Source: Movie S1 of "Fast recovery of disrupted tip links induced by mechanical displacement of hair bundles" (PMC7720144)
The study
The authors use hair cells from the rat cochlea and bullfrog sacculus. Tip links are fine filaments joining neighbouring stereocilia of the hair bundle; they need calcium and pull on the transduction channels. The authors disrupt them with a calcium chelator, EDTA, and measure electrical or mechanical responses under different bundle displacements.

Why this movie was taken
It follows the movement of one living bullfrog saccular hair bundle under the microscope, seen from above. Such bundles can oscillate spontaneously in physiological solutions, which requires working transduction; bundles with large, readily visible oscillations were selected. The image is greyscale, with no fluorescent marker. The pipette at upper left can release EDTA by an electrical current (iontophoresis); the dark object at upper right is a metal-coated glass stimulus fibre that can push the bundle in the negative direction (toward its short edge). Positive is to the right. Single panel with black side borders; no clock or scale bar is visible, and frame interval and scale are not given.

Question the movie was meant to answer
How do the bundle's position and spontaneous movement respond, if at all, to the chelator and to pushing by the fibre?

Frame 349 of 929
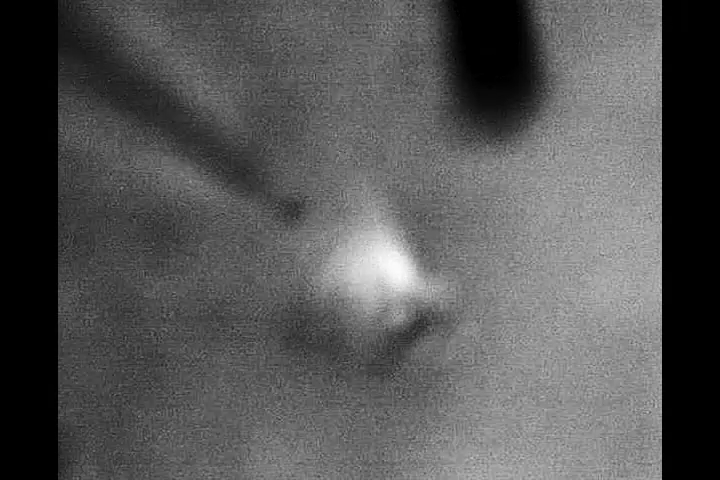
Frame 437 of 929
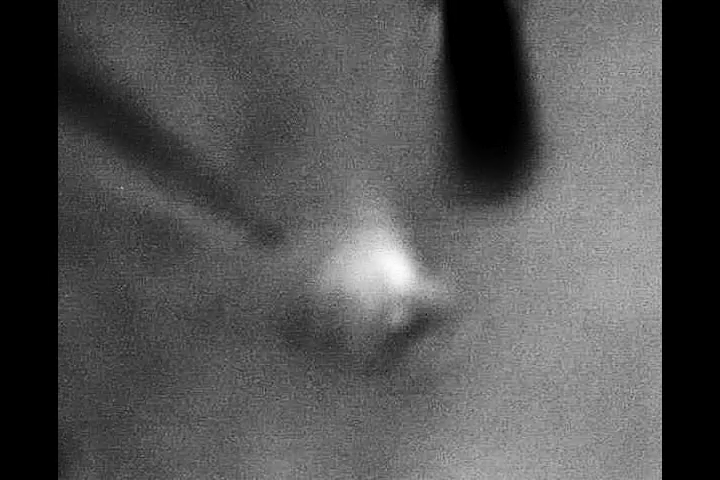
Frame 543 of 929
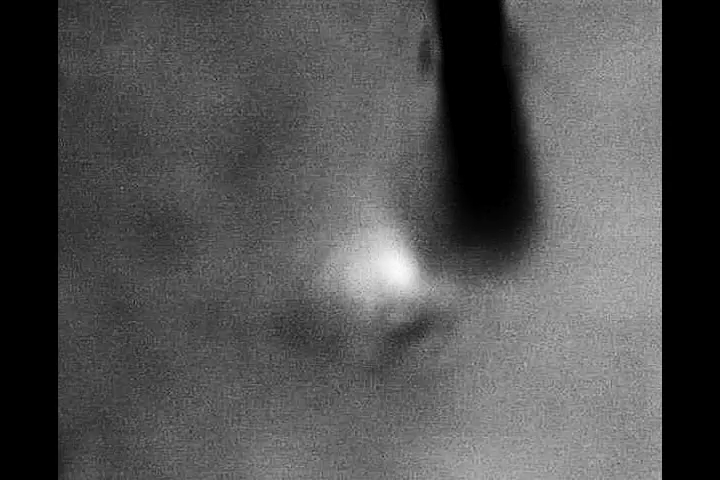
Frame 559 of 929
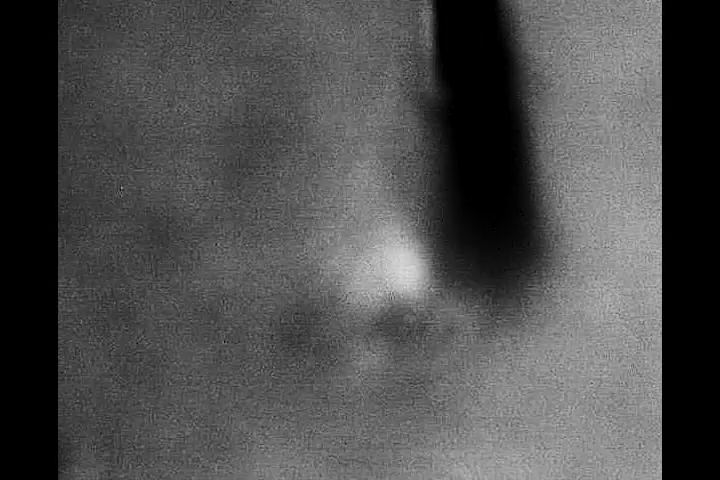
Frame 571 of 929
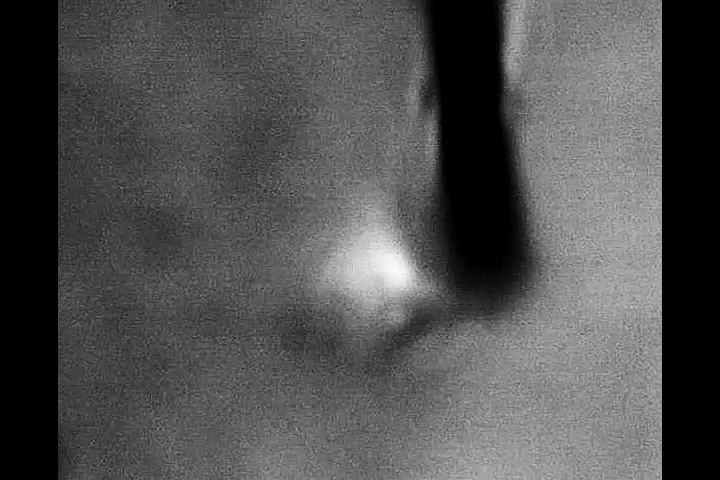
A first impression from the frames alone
The bundle stays relaxed and silent after the chelator source has gone, so returning calcium alone does not visibly restore tension. Frames: the pipette backs off from about 349 and is out of view by 504, yet the bundle keeps its positive posture with no baseline-like swings until it is pushed. Inference: if links had only softened, calcium's return should have re-stiffened them. Persistent silence suggests separated ends held too far apart by the straightened pivots. Proximity, rather than calcium or missing protein, may then limit rejoining. It is also a partial within-bundle control for the later push, although calcium was not measured and the frame interval is unknown.

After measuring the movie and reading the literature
Bundle stays silent until pushed, as already reported
After a brief squirt of a calcium-removing chemical, one frog hair bundle stays shifted and nearly motionless for about ten seconds, including a short stretch after the pipette has left, and moves on its own again only after a push; the paper plots this same movie and says an unpushed bundle stays silent for minutes.

A hair bundle that oscillates by itself has working transduction channels under tension from tip links. The first reader saw that, after EDTA, this bundle stayed shifted and silent once the pipette had gone, and inferred that calcium alone does not restore the links. The tests that would decide this (calcium near the bundle, a push in EDTA, the same bundle left unpushed) are missing from the movie and cannot be run on it.

The observation holds for 1 bundle of 1. The bundle jumps right between frames 281 and 283. Its position SD falls from 1.28 px to 0.22 px at 289-479 and 0.27 px at 503-537 with the pipette out of view; after the push it is 0.74 px. Silent, baseline and recovered windows never overlap, and there is no steady rise before the push. The background shows no sideways drift. Up to about 20% of baseline motion could remain. Silence cannot be measured from 541 to 611. The lower bundle still lies 5-7 px positive at 577-619, but its upper-left part hardly differs, so that later posture is less certain.

The timing also weakens the reading. Fig. 2C shows a current pulse of about 0.7 s. At an inferred 24.6 frames per second, release ended near frame 297, whereas the pipette stayed close until about 481. Of about 10 s of silence, only about 1.5 s is pipette-free.

The paper already holds the finding. Fig. 2C plots this plateau, and the text says an unpushed bundle stayed quiescent for minutes. It explains recovery by bringing the cadherin ends together and keeps refolding as an alternative. Clamped bundles recovered after negative displacement and not after positive.

Some of the paper's evidence counts against proximity as the whole story. One bundle in Fig. S4B settled negative of its starting point without obvious oscillation after a long exposure. A driven, tethered bundle regained stiffness without a sustained push, though its drive includes negative half-cycles. Of 16 rat cells, 9 recovered during such drive. Recovery was partial and failed with repetition.

I therefore rate separated links held apart by the positive lunge at about 65%, for this bundle. Residual low calcium, softened links and an altered operating point share most of the rest; the last has a precedent in overstimulated bullfrog bundles. The movie shows position only; links, tension and calcium are inferred. Compared with the source paper, nothing substantive is new.

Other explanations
1. Residual EDTA or low calcium: about 12%. For: not measured; the pipette stayed near to about frame 481. Against: a pulse of about 0.7 s, a 10 nA holding current, and an unpushed control quiet for minutes.
2. Softened or unfolded links that never separated: about 12%. For: the authors keep refolding as an alternative. Against: refolding within seconds without tension fits poorly with minutes of silence (inference); the movie cannot exclude it.
3. Links partly intact, with oscillation stopped by the changed operating point: about 8%. For: overstimulated bullfrog bundles go quiet while offset, then resume (PMC3591416); a 10-20% residual motion is not excluded. Against: the offset here does not clearly decay before the push, and sister bundles fell to pivot stiffness.
4. Artefact at 289-537: below 3%. No sideways background drift; silent and oscillating windows never overlap; repeated decoded frames fall only at 653, 767, 785 and 901.

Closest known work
Nearest: PMC7720144 (opened; source). Same movie, same observation, a longer unpushed control, the same proximity explanation. Nothing substantive is left as new.
PMC3591416 (passages opened): bullfrog bundles quiet after large deflections and resuming later on their own; same silence with offset, but mechanical cause and spontaneous recovery.
PMC3679001 (passages opened): mouse inner hair cells after BAPTA; few links at 15-45 min, current amplitude back by about 12 h; unaided slow regrowth in another cell type.
PMC7870652 (passages opened): rebinding of tip-link cadherins while ends stay close; no hair bundle.
PMC2894906 (not opened; abstract start only): recovery of transduction in rat outer hair cells after cross-link destruction.

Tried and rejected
- Slow return toward rest at 289-535: edge falls about 0.5-0.8 px, but drift of the same sign preceded EDTA.
- Gradual recovery of oscillation before the push: SD by block shows no steady rise.
- Complete silence: not shown; observed SD is above the zero-motion value, so only an upper bound of about 20%.
- Silence at 577-611: region cannot separate silent from recovered.
- Posture at 577-619 as clean proof: the upper-left region hardly shifts in x, so it is only supporting.
- Full return after the push: recovered SD is 0.74 px against 1.28 px before, in another focal plane, so amplitude is not comparable.
- First edge tracker: background control too noisy; replaced. A check failed and a check returned nothing; neither is used.

